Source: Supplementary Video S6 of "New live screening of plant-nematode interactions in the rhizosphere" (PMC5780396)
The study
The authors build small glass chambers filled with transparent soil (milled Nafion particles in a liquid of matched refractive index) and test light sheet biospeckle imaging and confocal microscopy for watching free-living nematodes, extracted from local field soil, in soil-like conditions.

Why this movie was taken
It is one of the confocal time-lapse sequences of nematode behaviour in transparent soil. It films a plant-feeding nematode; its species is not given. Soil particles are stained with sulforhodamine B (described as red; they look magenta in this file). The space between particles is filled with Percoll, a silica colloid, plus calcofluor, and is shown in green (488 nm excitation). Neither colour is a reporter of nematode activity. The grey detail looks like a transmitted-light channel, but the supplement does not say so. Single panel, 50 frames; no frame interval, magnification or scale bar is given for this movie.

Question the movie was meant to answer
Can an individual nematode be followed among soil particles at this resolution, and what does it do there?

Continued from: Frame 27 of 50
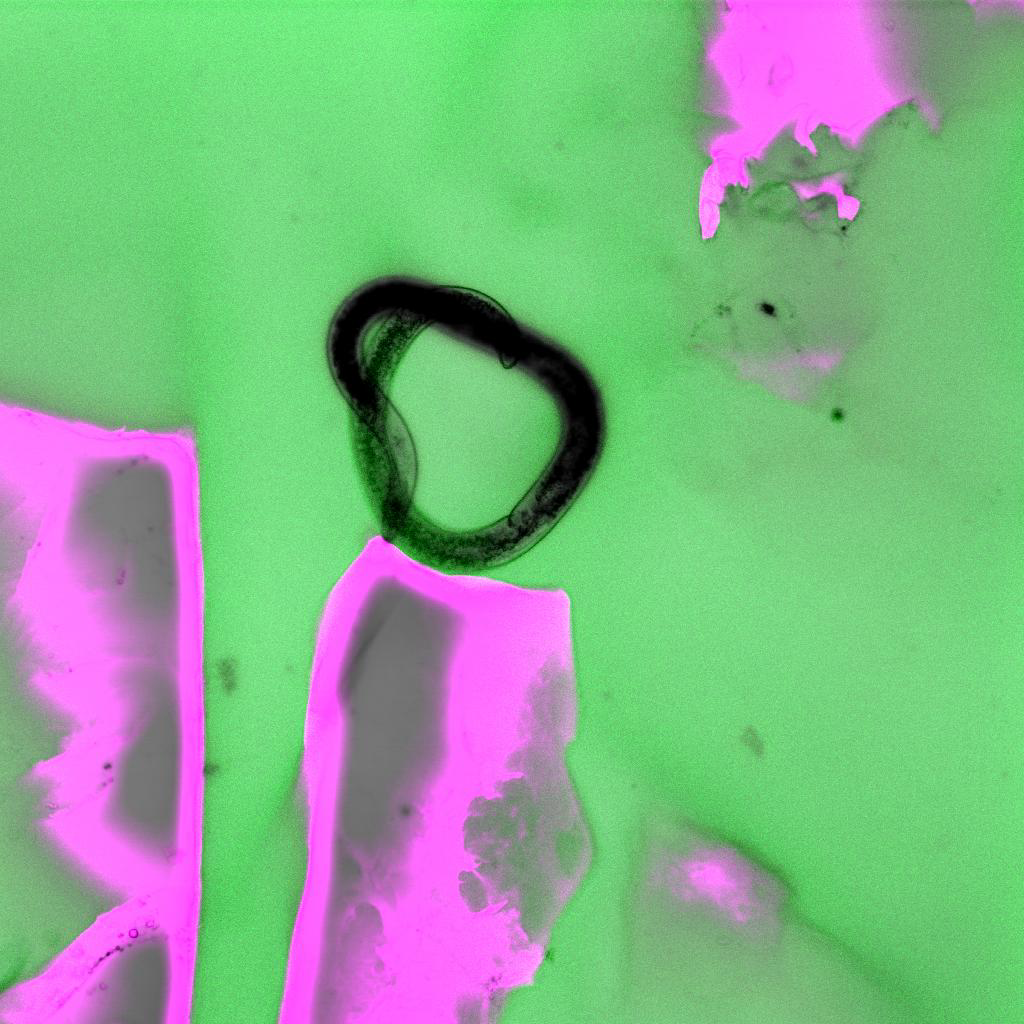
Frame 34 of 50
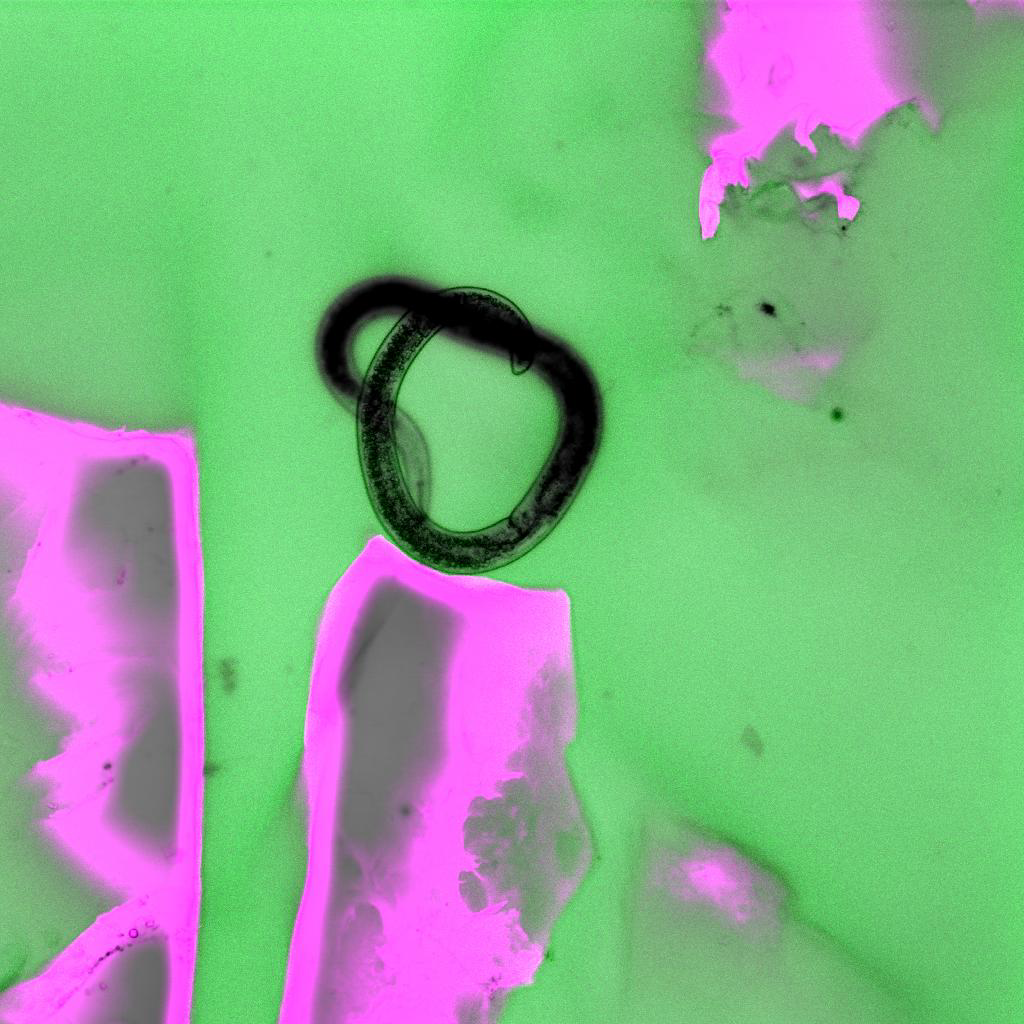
The worm now lets go of the particle's corner and settles into an open coil, its hind body rounding out while its probable head end sinks to another depth. Little changes at first. Then, over about two frames, the dark tip leaves the corner, the granular limb springs from a kinked path into a smooth arc, and the probable tail tip jumps along the upper bend.

This abrupt rounding suggests elastic recoil of the pressurised body once contact was lost, probably with muscle adjustment. The hind cuticle comes sharply into focus as the clear end blurs, so the limbs are separating in depth and sliding past each other.

Afterwards the upper bend pushes slowly outward, enlarging the gap between the limbs. The possible vulva hardly moves, so the tail's shift is mostly local reshaping, not whole-body sliding. By the current frame an axial rod running from the dark tip to a spot shows again in the clear end, the probable stylet and its knobs.

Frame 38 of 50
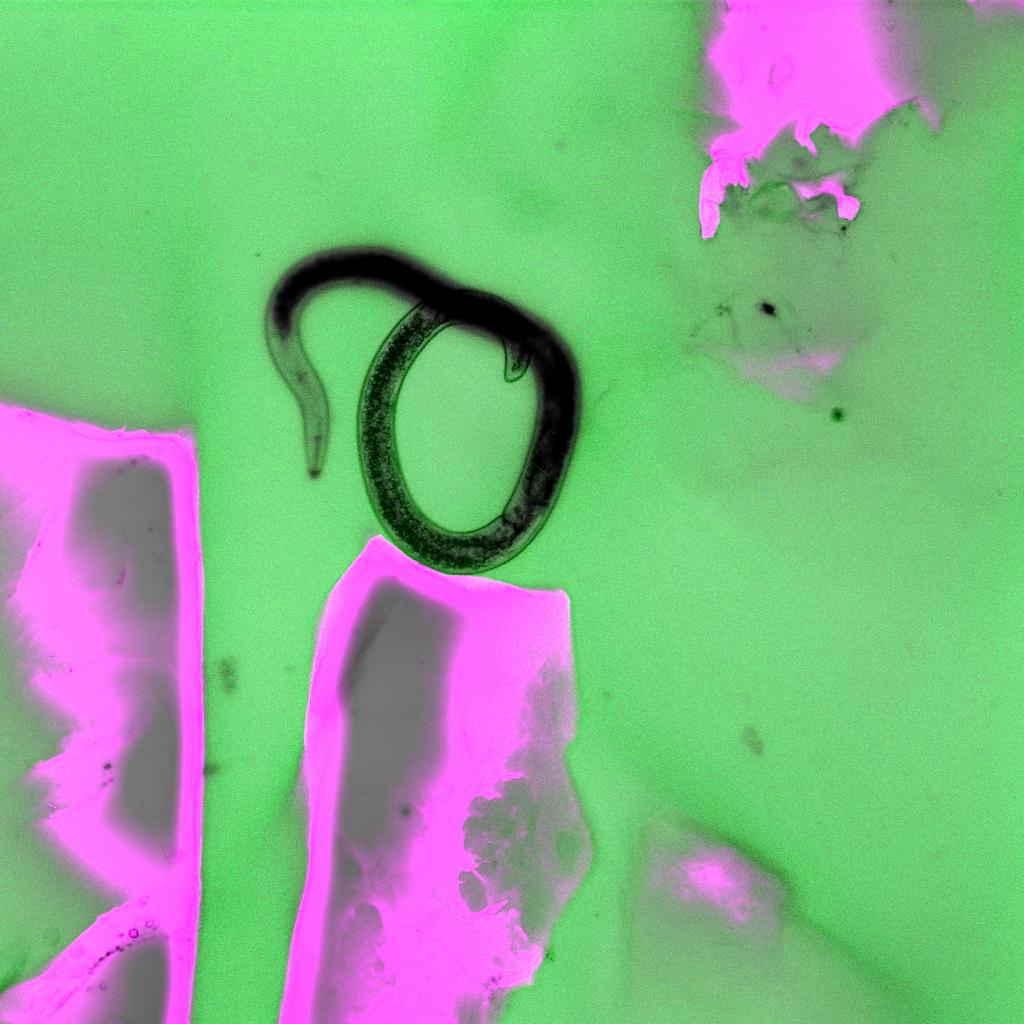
The worm is undoing its crossing: it swings its probable head end from inside the coil, past its own hind body, into the open pore, leaving it pointing toward the channel mouth. The front limb shifts little at first, then the clear end sweeps outward, and the tip has cleared the hind limb by the penultimate frame.

The hind loop stays on the particle's edge, with the possible vulva almost still, while the trunk opposite moves inward and the loop narrows. The front hook opens into a broad arch, but roughly the same length of gut lies beyond the crossing. This is therefore mainly active unbending, probably as muscle inside the hook relaxes and the opposite side shortens, rather than forward crawling. The resting coil may serve as an anchor.

The clear end sharpens as it emerges, showing a dark cap, a rod ending in a spot, and a larger spot nearly three times as far back. That is the arrangement of lip framework, knobbed stylet and median pharyngeal bulb in spiral nematodes (PMC10974908), so this end is almost certainly the head. The possible vulva lies about 56% of the way along the body, just behind the middle as in the spiral nematode Rotylenchus (PMC6930960), which fits an adult female.

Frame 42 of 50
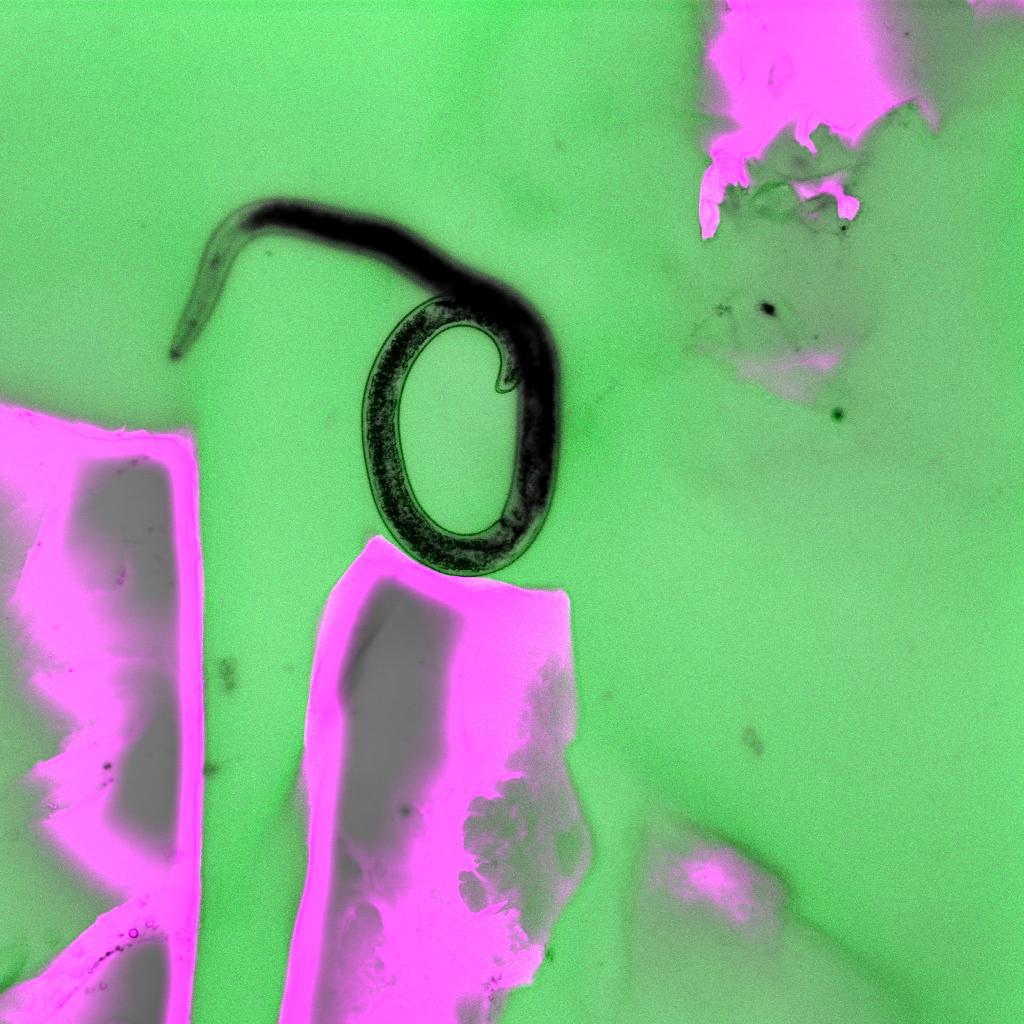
The worm keeps opening its front body like an arm hinged on the resting hind coil, sweeping its probable head out into the pore, slightly faster toward the end. The tip swings away from the channel mouth my last note had it pointing toward, and now faces the upper edge of the neighbouring particle without touching it.

The arch straightens and its remaining bend moves forward, to where the gut meets the clear region, while the clear end loses its S-curve. About the same length of gut still lies beyond the crossing and the possible vulva barely moves, so this remains unbending rather than crawling. The coil narrows slightly, perhaps a reaction to the swing.

The notch at the possible vulva lies on the coil's inner margin; if it is the opening, the coil is a ventral bend and dorsal muscle is probably opening the arch. Nematodes carry their main sense organs, the amphids, in the head (PMC12606542), so a sweep could sample chemical cues; here, searching is only a guess.

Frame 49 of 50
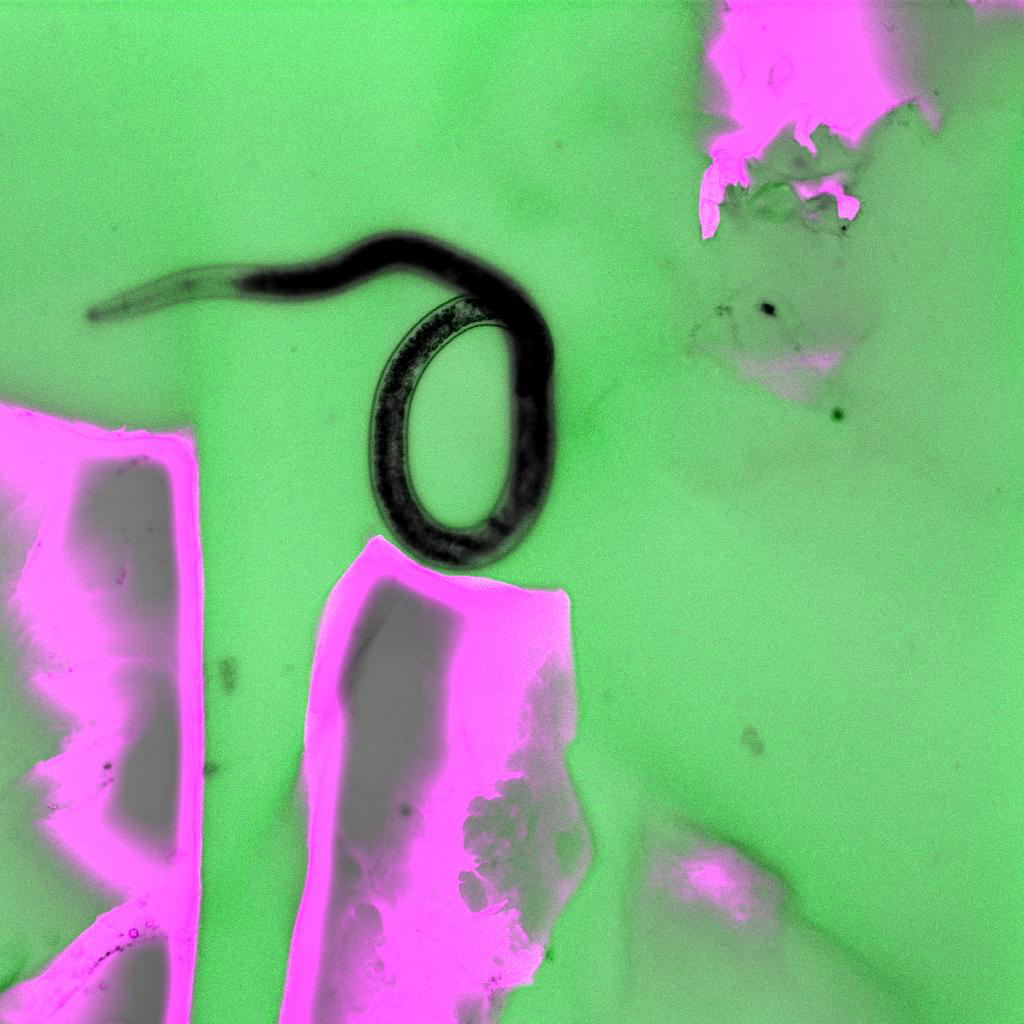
The worm finishes opening its front body, then throws it into an S-shape without travelling. The head sweeps outward fast at first, slows as the clear region straightens, then dips slightly toward the neighbouring particle without touching it. As the outward sweep ends, the front of the gut sinks and a counter-bend deepens behind it, followed by a sharper crest near the coil. Body-wall muscle is probably now shortening on opposite sides of adjacent segments.

The counter-bend runs about one body width toward the head over two frames, then stalls and only deepens; the crest shifts less. Bends passing headward drive a nematode backward, so this may be an attempted reversal that as yet moves the animal little. The possible vulva barely moves until the last frame, when it starts to slip round the coil's base. The coil narrows and blurs, so the hind body is shifting in depth as the probable tail tip tucks across the front limb.

The rod and bulb keep their distances from the tip, as a stylet at rest and an internal pharyngeal bulb would. One worm can thus be followed as it reorients; no feeding is seen.

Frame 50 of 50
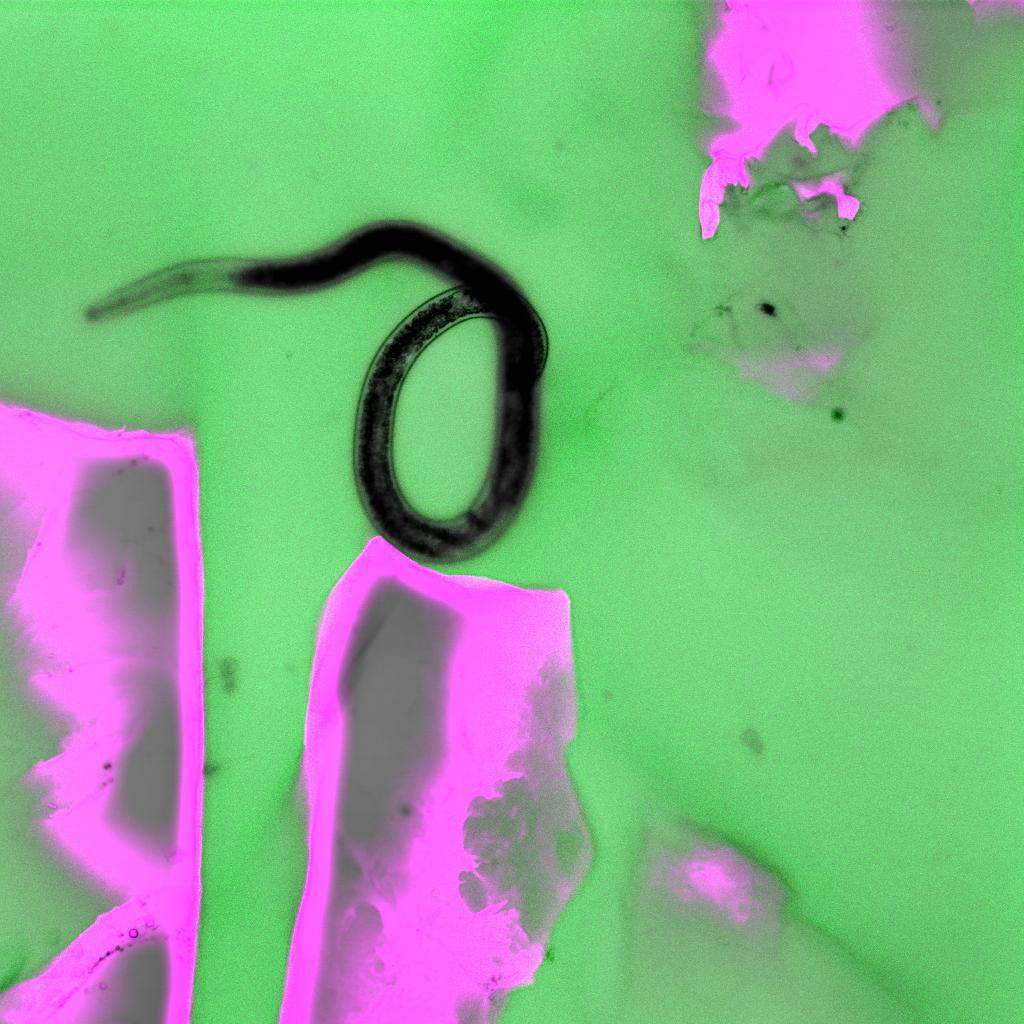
The worm is now drawing its hind coil toward its head, while the head tip hardly moves. The coil slides along the particle's edge until its base lies against the corner, and the possible vulva goes slightly farther than the coil does, slipping round its base toward the tail side. The coil I treated as a resting anchor is therefore a movable one.

Between the two ends, the gut's crest rises and the S-bend deepens, with little forward or backward travel of the bends. Body-wall muscle is probably shortening on the inside of each bend, which brings the ends closer together. The rounded rear part protrudes farther past the front limb's outer edge, so the self-crossing is shifting too; with the vulva's slip, this hints at slight tail-first sliding. The coil continues to blur as it shifts in depth.

This could be the start of a forward pull or of a further small reversal, but without travel of the head it still reads as reorientation. The animal remains followable to the end, with no root or feeding seen.

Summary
A nematode moves by contracting body-wall muscle on opposite sides against a pressurised fluid cavity and elastic cuticle. When bends travel along the body against a resisting medium, they drive crawling. Here most displacement came from reshaping, with considerable slip. No frame interval is given, so times are frame numbers.

At frame 1 the looped worm has its clear head end at the channel mouth. A dark cap, a rod with a basal spot and a larger spot behind it, probably lip framework, stylet and median bulb, mark it as the head. By frame 14 that end has retreated to the particle's corner, its very tip tilted out of focus, while the trunk swings toward the channel. Between frames 14 and 20 the body slides tail-first by about one body width while the loop swings about three. By frame 20 the limbs overlap and the probable tail tip shows inside the coil. The clear region flips across the hind body around frames 22–25 with its tip still at the corner; the tip leaves around frames 29–30, and the hind body abruptly rounds out. The head swings clear by frame 37, then sweeps across the pore until about frame 45. The front body forms an S whose counter-bend runs briefly headward, then stalls. At frame 50 the coil slides toward the head, without sustained crawling.

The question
The movie answers partly. Following an individual is clearly possible here: one worm remains identifiable through all the frames, even where its tip overlaps a particle's edge (frames 14 and 20) and although its body crosses itself throughout. Focus loss hides some detail, so contact and depth are uncertain.

What it does is clear as posture: it withdraws from a channel mouth, reorients around a corner and sweeps its head through the pore (frames 1, 14, 38 and 50). Why it does so is not answered. No root or feeding is seen, the probable stylet shows no thrust where it can be measured (frames 37–50), and one worm among few particles cannot establish typical soil behaviour.

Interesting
The hind body stays coiled while the front reorients (frames 34–50). It could act as a movable anchor or be a habitual resting posture: spiral nematodes such as Rotylenchus have a spiral or C-shaped body habit and a vulva just behind mid-body (PMC6930960), as here, though this does not identify the species. The coil's persistence is clear, its function uncertain. Confirming the vulva at high magnification would test whether the coil is ventral; comparing pores with and without particles would test anchoring.

The hind body rounds out within about two frames of the head leaving the corner (frames 28–31). Contact may store elastic energy that recoil releases, although muscle could do the same. My confidence is moderate to low. Faster, timed imaging of active and anaesthetised worms bent against a corner, then released, would help separate them.

The head leaves the channel and sweeps the pore without sustained travel (frames 38–49). This could be searching, spontaneous reorientation or avoidance of laser light; two other nematodes, C. elegans and Pristionchus pacificus, avoid short-wavelength light (PMC11563456). The sweep is clear, the cause a guess. Dimmer or infrared imaging, with and without a root-exudate gradient, would test these explanations.

